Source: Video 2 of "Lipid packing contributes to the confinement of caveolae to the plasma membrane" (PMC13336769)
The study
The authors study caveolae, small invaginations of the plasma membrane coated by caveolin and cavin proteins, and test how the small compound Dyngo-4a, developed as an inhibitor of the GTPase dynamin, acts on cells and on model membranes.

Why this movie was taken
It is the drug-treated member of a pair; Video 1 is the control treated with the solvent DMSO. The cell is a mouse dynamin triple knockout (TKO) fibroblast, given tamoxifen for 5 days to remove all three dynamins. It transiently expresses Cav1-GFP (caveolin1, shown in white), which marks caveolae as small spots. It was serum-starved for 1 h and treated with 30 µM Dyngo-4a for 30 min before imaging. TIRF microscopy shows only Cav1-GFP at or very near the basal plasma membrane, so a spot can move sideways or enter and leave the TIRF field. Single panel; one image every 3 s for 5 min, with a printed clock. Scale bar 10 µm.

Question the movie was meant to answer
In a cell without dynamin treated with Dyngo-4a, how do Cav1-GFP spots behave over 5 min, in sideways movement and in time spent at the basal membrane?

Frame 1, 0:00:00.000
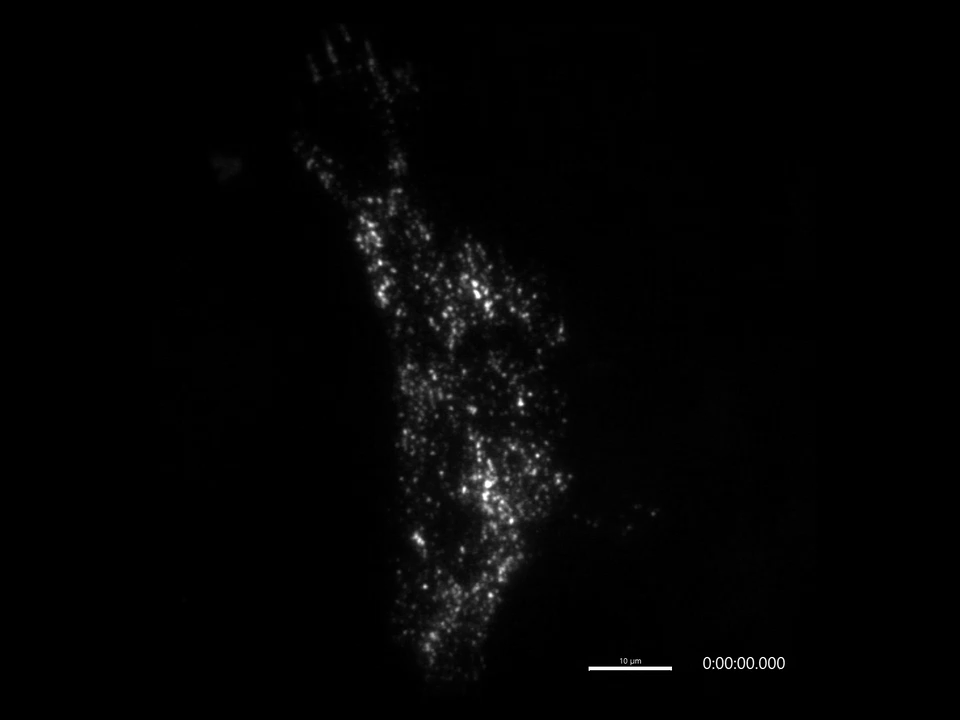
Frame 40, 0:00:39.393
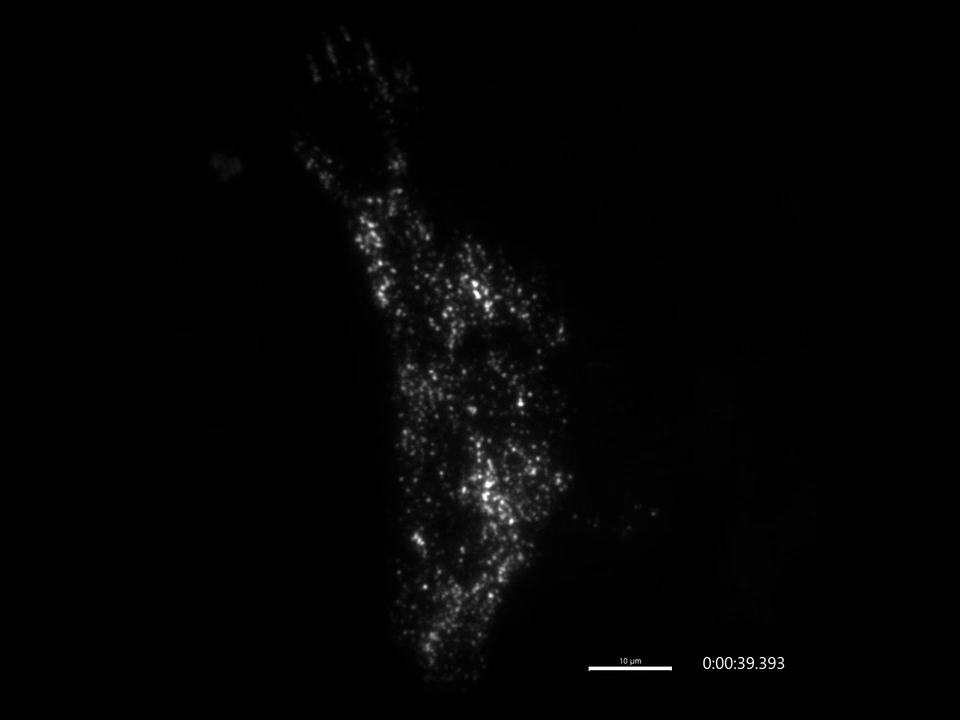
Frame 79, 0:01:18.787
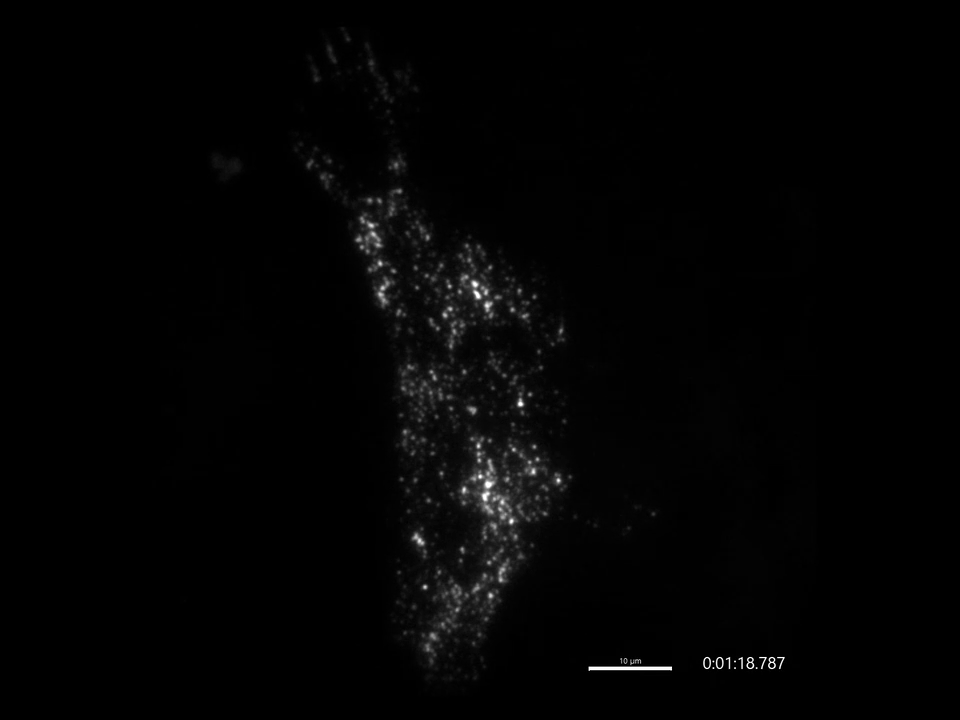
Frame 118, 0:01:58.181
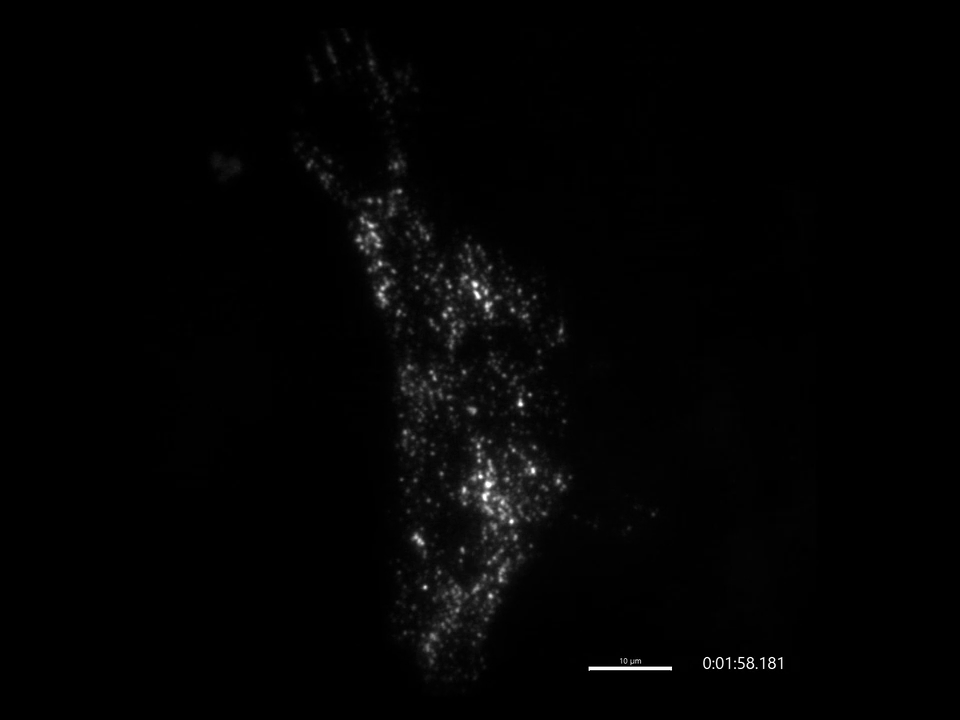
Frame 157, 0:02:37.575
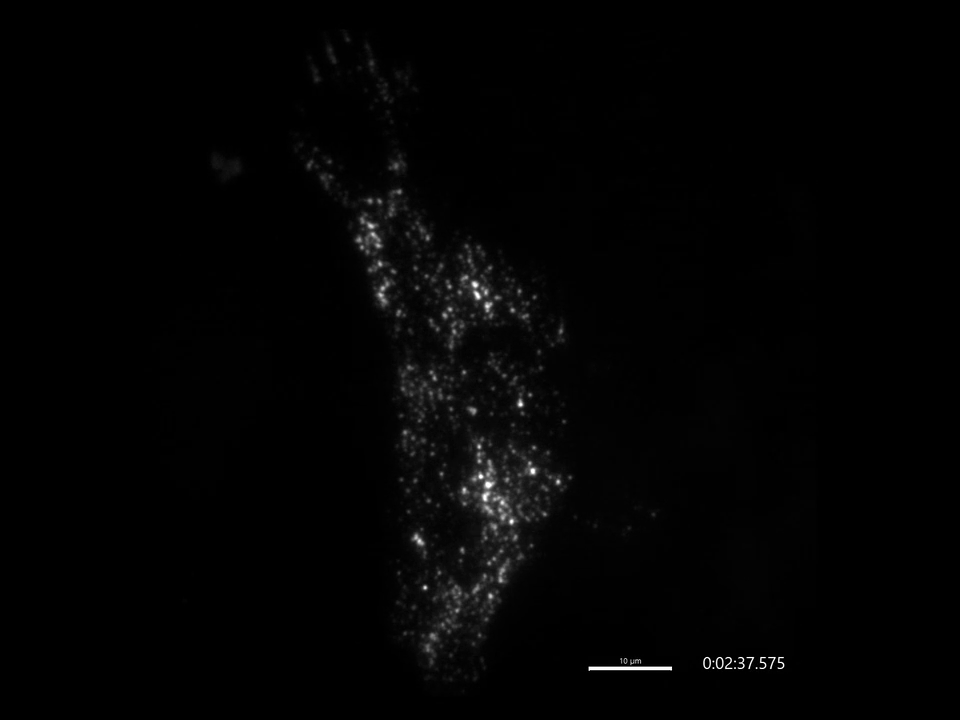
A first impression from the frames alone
One lobe keeps its caveolin mobile while the rest of the base is nearly frozen. Seen: losses, short slides, arrivals and brightness changes concentrate in one lobe, where about 65% of starting sites are still occupied at the end against about 94% elsewhere (counts from the notes). A bright cluster beside the lobe holds still. Inference: a drug that stiffened the whole membrane evenly should not spare one patch, so local actin, EHD2 anchoring, adhesion, tension or drug exposure may decide whether a caveola is immobilised. Nothing in the background explains this contrast.

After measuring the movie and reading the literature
One lobe of a drug-frozen cell still creeps
In the one drug-treated cell where this was seen, a single lobe kept slow turnover and creep of its caveolin spots while the rest stood nearly still, yet even this lobe spread about 30 times less than the untreated cell.

One cell, one lobe. Its cause cannot be tested here: no actin, EHD2, adhesion or membrane marker was imaged, and the contrast did not repeat in the only other treated movie (0 of 1; patchiness p=0.22).

What is seen is solid. Caveolae in this dynamin-free, Dyngo-4a-treated fibroblast are almost stationary, but in the lower-right lobe and the margin below it 75 of 121 starting spots are still in place at 5 min, against 373 of 413 elsewhere; new spots make up 27% against 6%. A frozen copy of the first images, bleached and made noisy, keeps 98-99% in both regions, and the gap survives matching by crowding and brightness. Losses are more clustered than in any of 500 permutations. The first reader's counts hold.

The phrase 'keeps its caveolin mobile' does not. With the same tracker, the lobe's extra spread is about 30 times smaller than in the single DMSO cell at every lag, and that cell keeps only 13% of sites, near its 9% chance level. The lobe is incompletely frozen, not spared. Its core is as stable as elsewhere; change sits along the upper, right and lower margin.

Spots that moved more than 0.12 µm tend to go inward: 34 of 42, in 28 of 30 spatial blocks, and 22 of 25 after removing tracks with large single steps. This suggests slow residual contraction or inward cortical flow, as known for CAV-1 vesicles on contractile actin arcs in untreated U2OS cells (PMC8076160). Several measurements weaken that reading. Equally convergent discs occur in Video 3, without patchy loss, and along the margin of the DMSO cell (13 of 58 discs). The convergence nearly vanishes when displacements of 1 px or more are dropped, neighbours agree only within about 1 µm, growth of the spread is near diffusive, and flow alone does not explain lost and brightened sites. Locally weaker immobilisation is almost as likely, and a small height change of the lobe is not excluded, since its diffuse light fell later than elsewhere. I put contraction or flow at 0.4.

The source paper plots this very cell in Figure 1D, where the lobe carries the longest streaks and a knot of short-duration tracks. In the passages read it does not mention this and reports averages and 'almost no short duration tracks'. The authors' tracks independently argue against a video-codec artefact. Within-cell variety of caveola mobility is established (PMC9929934). The result is real, modest, from one cell, and a new case of a known kind. Tracking more treated cells with an actin and a membrane marker would decide the cause.

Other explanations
1. Locally weaker immobilisation (drug exposure, EHD2, adhesion, lipid order), with slow diffusion and turnover rather than flow: 0.33. For: exponent 0.88, losses, arrivals, short-range coherence only. Against: inward bias. No probe; untested.
2. Slow height change of the lobe in the TIRF field as main cause: 0.12. For: lobe diffuse light stayed high to 150 s (1.05 v 0.82-0.95) then fell to 0.91; spot common mode ranged 0.90-1.03. Against: spot-intensity pair correlation only 0.015-0.022; sideways sliding is visible. Not excluded without a membrane marker.
3. Movement of the adjacent cell edge: 0.10. For: margin below gains about 0.5 µm at two rows. Against: outline change at the upper right is as large per edge length (0.84 v 0.67-0.93 px) without the losses.
4. Crowding, bleaching, codec or tracking artefact for the whole contrast: 0.05. Against: frozen simulation 98-99%; stationary spots follow sub-pixel drift and bleaching; the authors' own Imaris tracks show the same lobe.

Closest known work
Nearest: PMC13336769 (source, opened): same cell, contrast visible in Fig 1D, uncommented. Left as new: the regional numbers, the 30-fold gap to DMSO, and an inward bias.
PMC9929934 (Larsson 2023, opened): same kind of tracking in HeLa; stable and dynamic caveolae coexist in one cell, slow diffusion with occasional directed leaps, actin could restrict movement, extra EHD2 shortens displacement. Passages read do not describe a confined mobile lobe under Dyngo-4a.
PMC8076160 (opened): peripheral CAV-1 vesicles move inward with contractile actin arcs. Differs: untreated U2OS, cytoplasmic vesicles, actin labelled.
PMC7939723 (review, opened): only a portion of caveolae motile; overexpressed Cav1-GFP gives many mobile molecules.
PMC4138991 (opened): no match for ruffling or triple knockout. Park et al. 2013 known only as cited by the source.

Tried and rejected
Drift, bleaching, crowding, brightness and edge distance as causes. Transient flash counts: 206 v 58 per 1000 px², but noise grows with intensity, so not used; brightness-matched fluctuation is only about 1.1-1.25 times higher in the lobe. Coherent sliding of the whole lobe: re-registration helps only in parts and coherence ends by about 1 µm. Outline change as lobe-specific: no. Convergence as a property unique to this lobe: rejected, since similar discs occur in Videos 1 and 3. The three same-cell comparison regions without convergence had only 11-20 usable vectors each, above 0.5 px, so they are weak negatives.

